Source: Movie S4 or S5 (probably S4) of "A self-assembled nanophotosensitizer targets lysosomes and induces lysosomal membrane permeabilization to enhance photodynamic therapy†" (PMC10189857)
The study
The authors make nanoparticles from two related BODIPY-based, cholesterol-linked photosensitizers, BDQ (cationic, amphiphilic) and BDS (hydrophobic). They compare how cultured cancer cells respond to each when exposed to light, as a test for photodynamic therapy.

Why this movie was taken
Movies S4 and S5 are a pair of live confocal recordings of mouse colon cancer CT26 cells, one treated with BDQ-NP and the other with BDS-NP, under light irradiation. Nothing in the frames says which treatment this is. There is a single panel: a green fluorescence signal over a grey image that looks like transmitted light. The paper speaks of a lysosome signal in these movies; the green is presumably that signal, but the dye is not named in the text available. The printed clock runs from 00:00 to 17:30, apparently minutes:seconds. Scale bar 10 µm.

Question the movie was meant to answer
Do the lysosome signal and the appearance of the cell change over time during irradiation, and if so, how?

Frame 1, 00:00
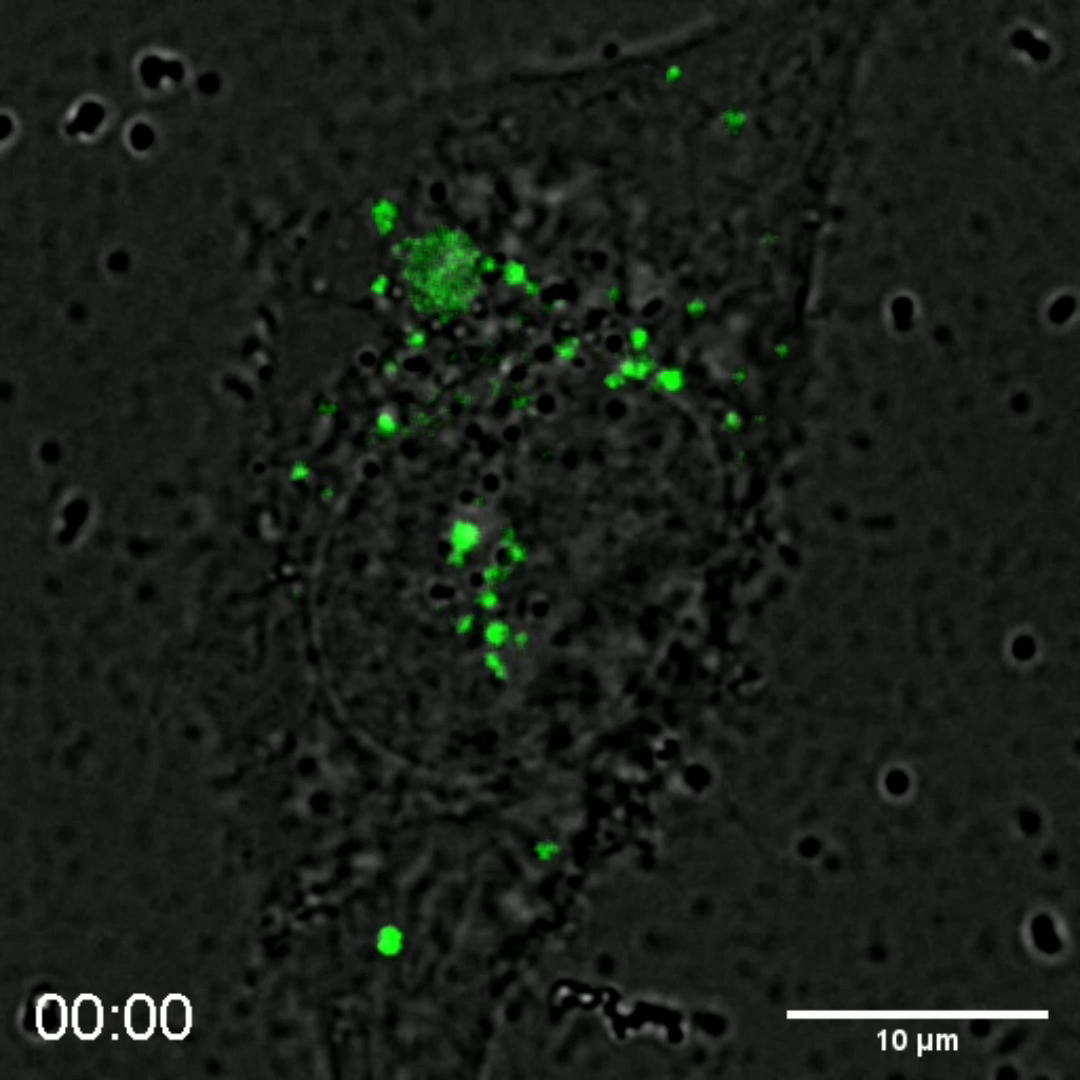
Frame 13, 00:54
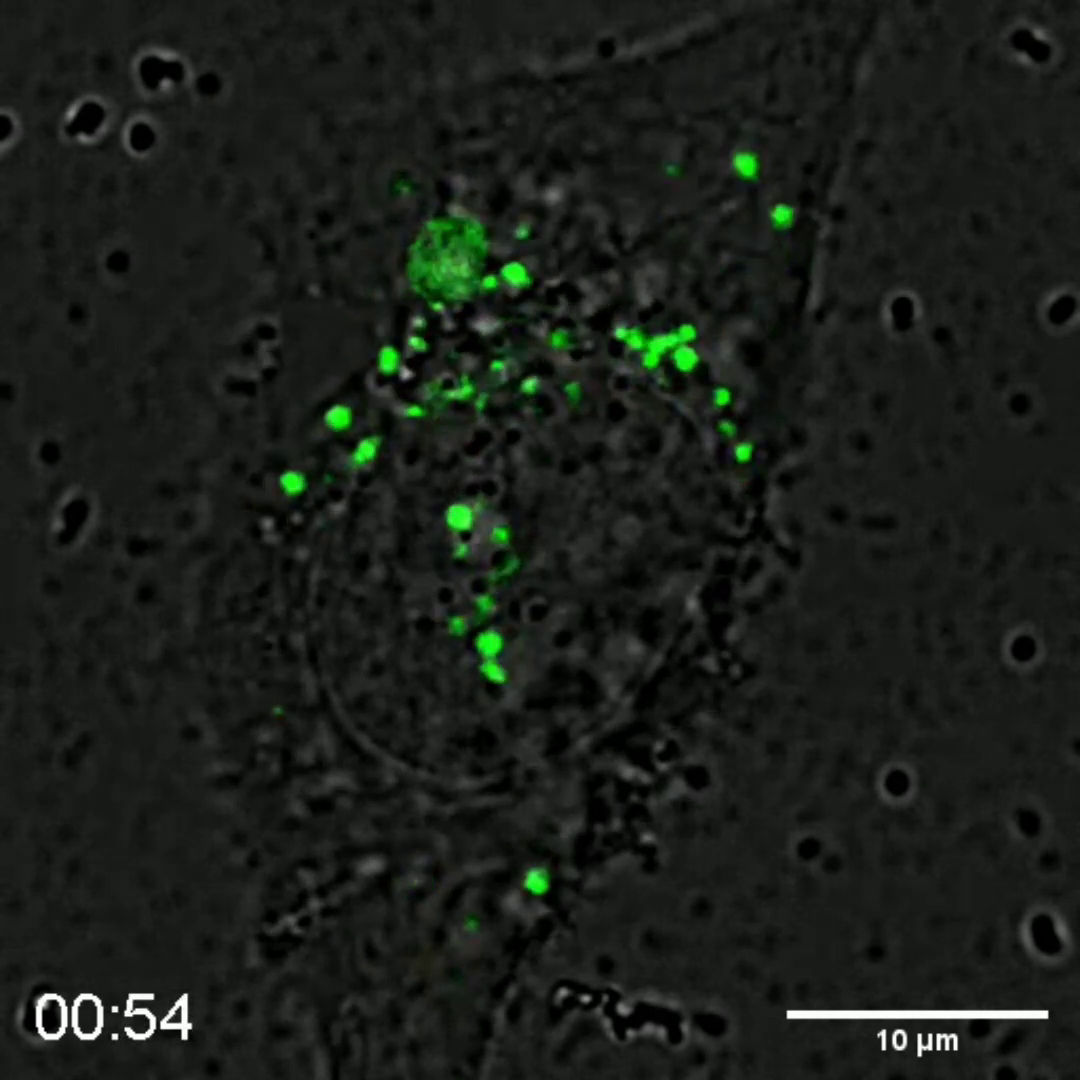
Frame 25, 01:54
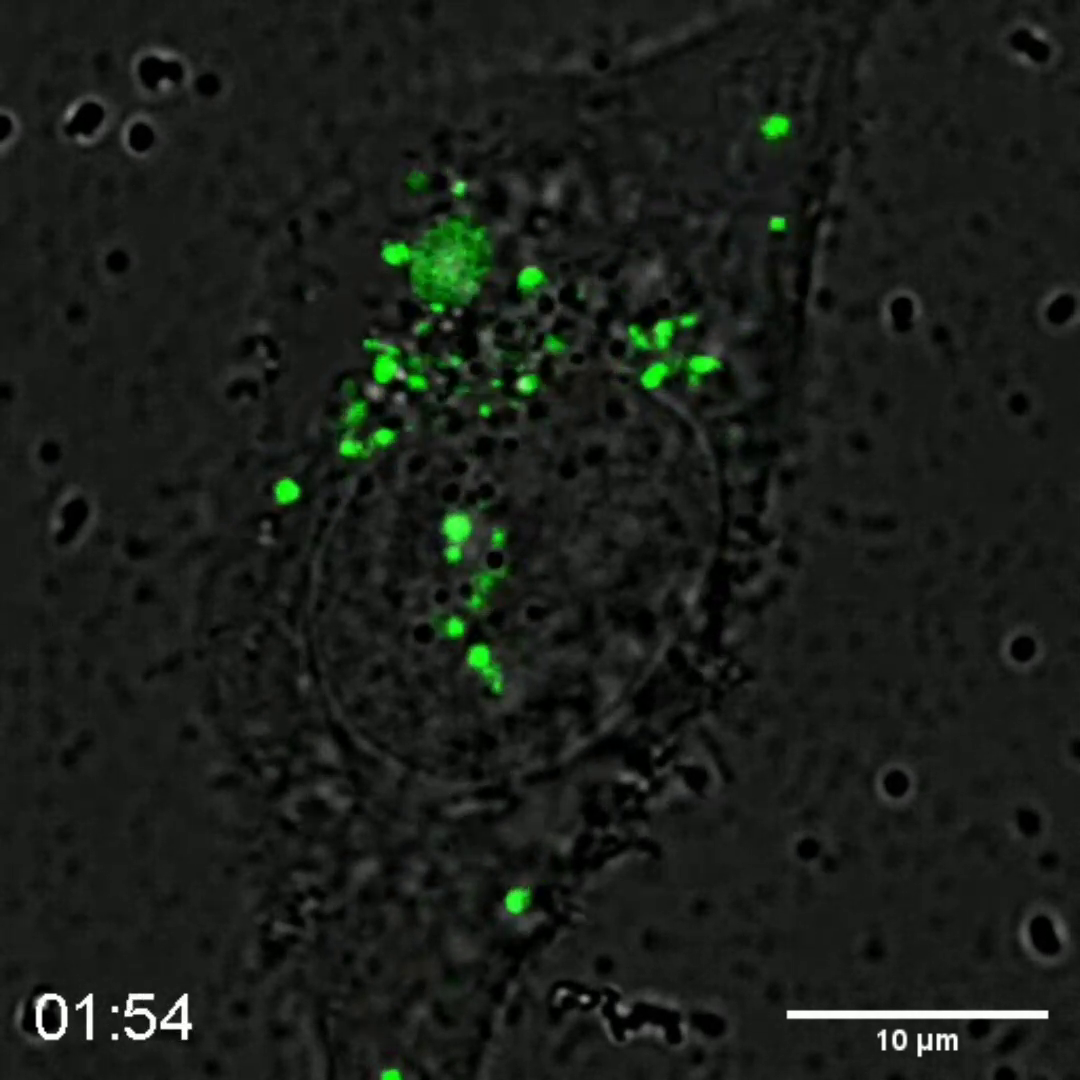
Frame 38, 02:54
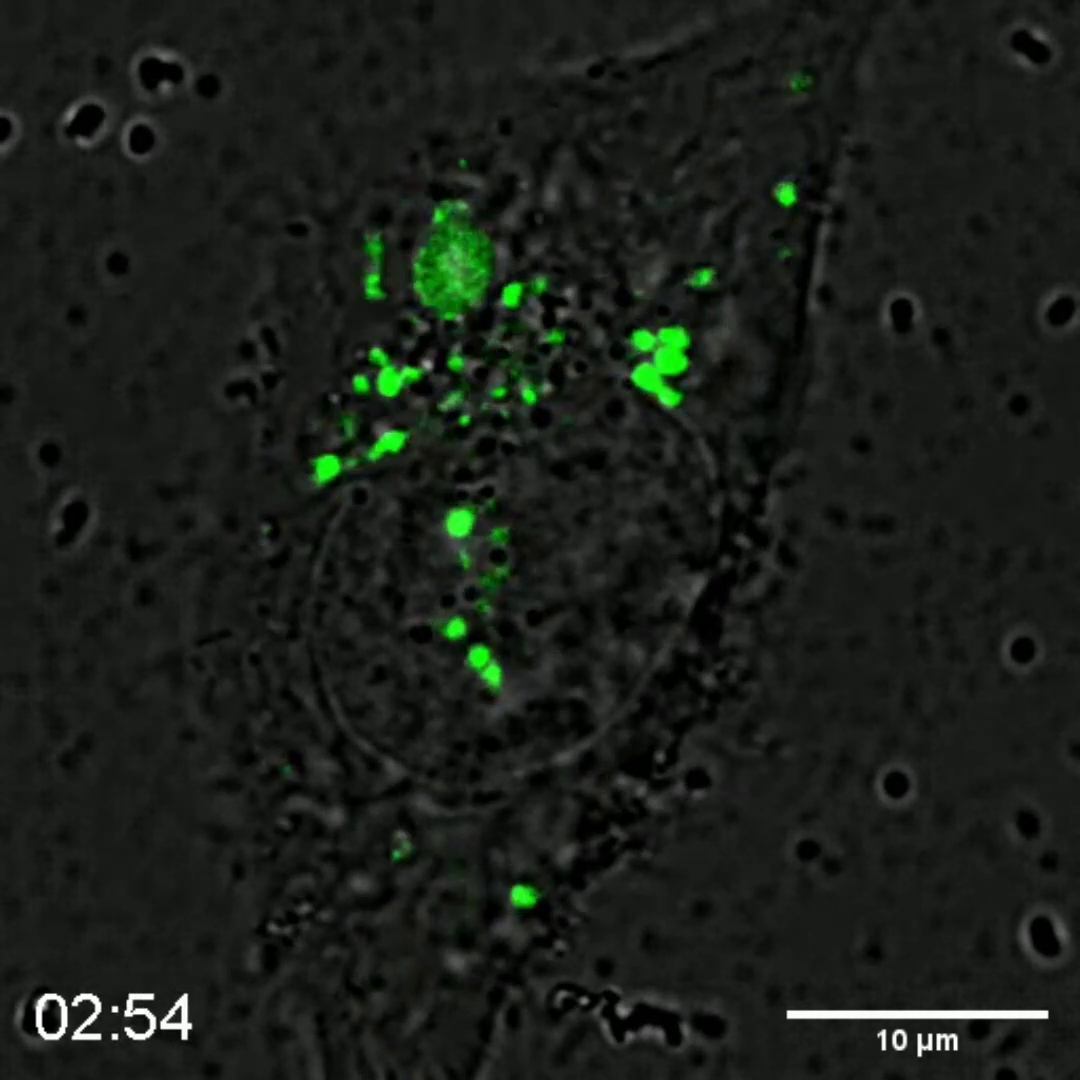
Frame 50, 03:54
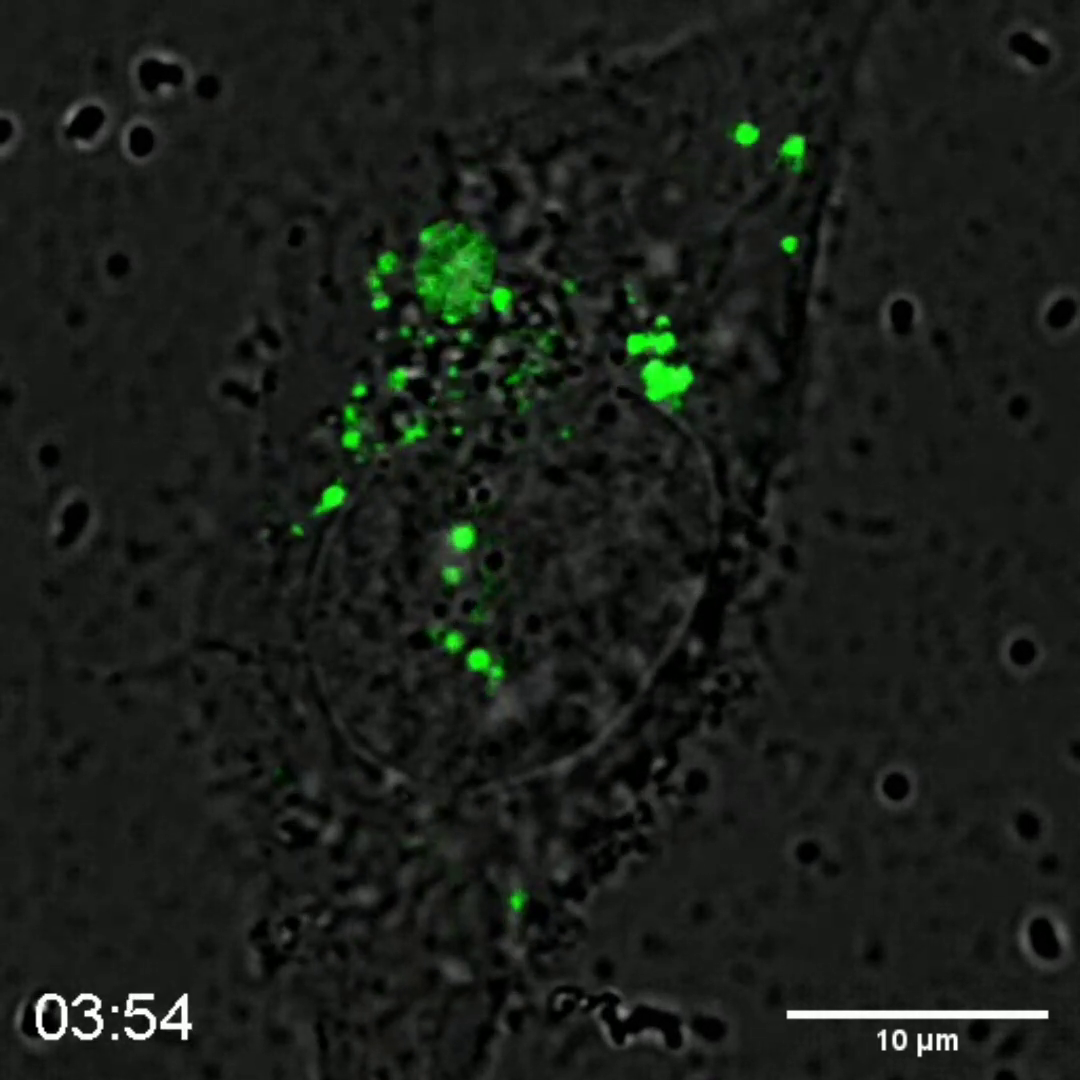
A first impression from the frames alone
Lysosomal label rises to well over twice its starting level during irradiation. Seen: puncta become brighter and more numerous, and the large body goes from dim and grainy to almost uniformly bright without growing. The notes put both rises near 2.6 to 2.7 times. Established: repeated illumination usually bleaches a dye, and damaged lysosomes usually lose small acidotropic dyes, so a sustained gain is the opposite of the expected injury readout. Inference: the cell may still be loading dye or acidifying its lysosomes, the dye may be dequenching, or light may release or activate fluorescence from the nanoparticle itself. Small puncta look saturated early, so their true rise may be underestimated; the initially unsaturated large body is the better gauge.

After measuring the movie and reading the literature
Lysosome dye brightens in one "unchanged" control cell
In the one control cell shown, which the paper describes as having unchanged lysosomes, the displayed green lysosome dye roughly doubles during 17.5 minutes of red light, most cleanly in one large compartment of constant size, but without a light-off or dye-only recording the cause cannot be named and ordinary dye redistribution is the likeliest.

The decisive controls do not exist here: no light-off, dye-only or nanoparticle-only movie, no raw data, no second BDS-NP cell. What follows is one cell and, for the cleanest measurement, one compartment.

The movie is the BDS-NP control: Fig. 3b shows the same cell. The dye is LysoTracker Green under continuous 660 nm light at room temperature.

Seen: displayed total green rises 2.1-2.4 fold, or 1.8 fold if the grainy opening frames are left out. The core of the large round compartment, mostly below display ceiling, rises 2.33 fold (1.95 from the later baseline) while its half-maximum area changes to 0.90; brightening occurs at every radius. Background is constant and strongly green pixels multiply eightfold, so frame-by-frame rescaling is not the cause.

Against the broad version: the rise is not population-wide. Peaks outside the body go from 41 to 68, but median signal per peak rises only 1.27 fold, limited by saturation. The nuclear cluster gains 4.7 fold after a dip, the right perinuclear group falls, and others fluctuate. Puncta moving into the optical section probably contribute. Movement explains the constant-size body poorly. The body's rise is also uneven, with a pause at frames 126-157.

The same measurement finds the opposite in the one BDQ-NP cell: signal falls to about 3% and the cell blebs.

Untested cause: continued redistribution of dye into intact acidic compartments after heavy loading and washes leads at about 45%, by inference; no reservoir was identified. A green photoproduct of BDS or dequenching follows. Red light makes blue-shifted products of other dyes, but diffuse green rises in only one of six cell regions, the perinuclear centre (a weak test near the display floor), and the more lysosomal BDQ shows only loss. Transfer from docking puncta does not predict the rate. Extra acidification is weakened, not excluded, by Fig. S22, where acridine-orange red falls slightly with light in BDS-NP cells, as in PBS.

The paper says "unchanged lysosome signals". Its panels and movie show a rise in this cell. The main contrast stands, since lysosomal signal is plainly not lost, but the reading is a steady baseline only in words. Of the papers opened, none shows LysoTracker Green gaining in this way; the closest show bleaching or loss. What is new is a single measured trace, of modest interest. The deciding test is the same time course with 660 nm off, dye only, and BDS-NP without LysoTracker.

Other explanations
1) Photochemical brightening, about 25%. 1a) Dequenching of overloaded dye: 500 nM versus 75 nM in PMC7072415. Against: the body is dim per pixel, so self-quenching is least expected where the rise is cleanest (inference). 1b) Green photoproduct of distyryl-BODIPY BDS: 640 nm light gives blue-shifted products of other dyes (PMC11543600) and singlet oxygen cleaves SYTO62 (PMC4814926). Against: BDS only partly overlaps LysoTracker (R=0.424, Fig. 2c), so non-lysosomal green should rise too; diffuse green between puncta does not rise in 5 of 6 cell regions (e.g. nucleus 2.48 to 2.19, lower cytoplasm 2.57 to 1.56). For: it rises in the perinuclear centre (3.5 to 5.5). Values near the display floor, so a weak test. BDQ (R=0.932) shows only loss, though rupture could hide a product.
2) Focus or cell movement as sole cause, about 15%; likely a contributor. For: regional swings and more puncta rather than brighter ones. Against: body area constant, brightening at every radius, sharpness stable; detrended body versus total r=0.19.
3) Transfer from docking lysosomes as main cause, about 5%. For: bright puncta touch the body. Against: touching signal does not predict its rate (rho 0.05; lagged r -0.37 to 0.15).
4) True extra acidification or sublethal stress response, about 8%. Against: population acridine-orange red in BDS-NP cells falls slightly with light (about 5300 to 4550 by eye, Fig. S22), like PBS; different dye, added after light, so not decisive.
5) Display scaling, about 2%.

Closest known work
Nearest opened: PMC10189857, the source: same cell, called unchanged. What is left as new is only the measured rise in this one cell. PMC7254985 (opened): LysoTracker Green bleaches to 18% after 80 s of full-power light and fades with chloroquine; same dye, opposite direction, stronger light. PMC7072415 (opened): lysosomal photosensitizer plus light reduces LysoTracker signal in HT-29 cells; resembles the BDQ movie. PMC11543600 (opened): red light makes blue-shifted dye products; cites Freundt 2007 (LysoTracker Red to green), seen only as a reference. PMC4814926 (opened): singlet-oxygen conversion of SYTO62; other dye family. PMC10107923 (abstract only): photooxidation conversion of styryl-coumarins. None of these shows LysoTracker Green gaining under red light with a photosensitizer.

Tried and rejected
Two early body-tracking attempts failed (a check gave no output; a check had a wrong start point, 35/221 frames, body numbers and body correlations discarded); a check is valid. The broad claim of a whole-population rise was dropped, and the size lowered after the frames 11-30 baseline. Per-frame rescaling rejected. Docking as driver not supported. Widespread photoproduct not supported by diffuse signal except in one region. Literature searches for a LysoTracker rise under irradiation found none; styryl-BODIPY photoproduct in lysosomes not found.

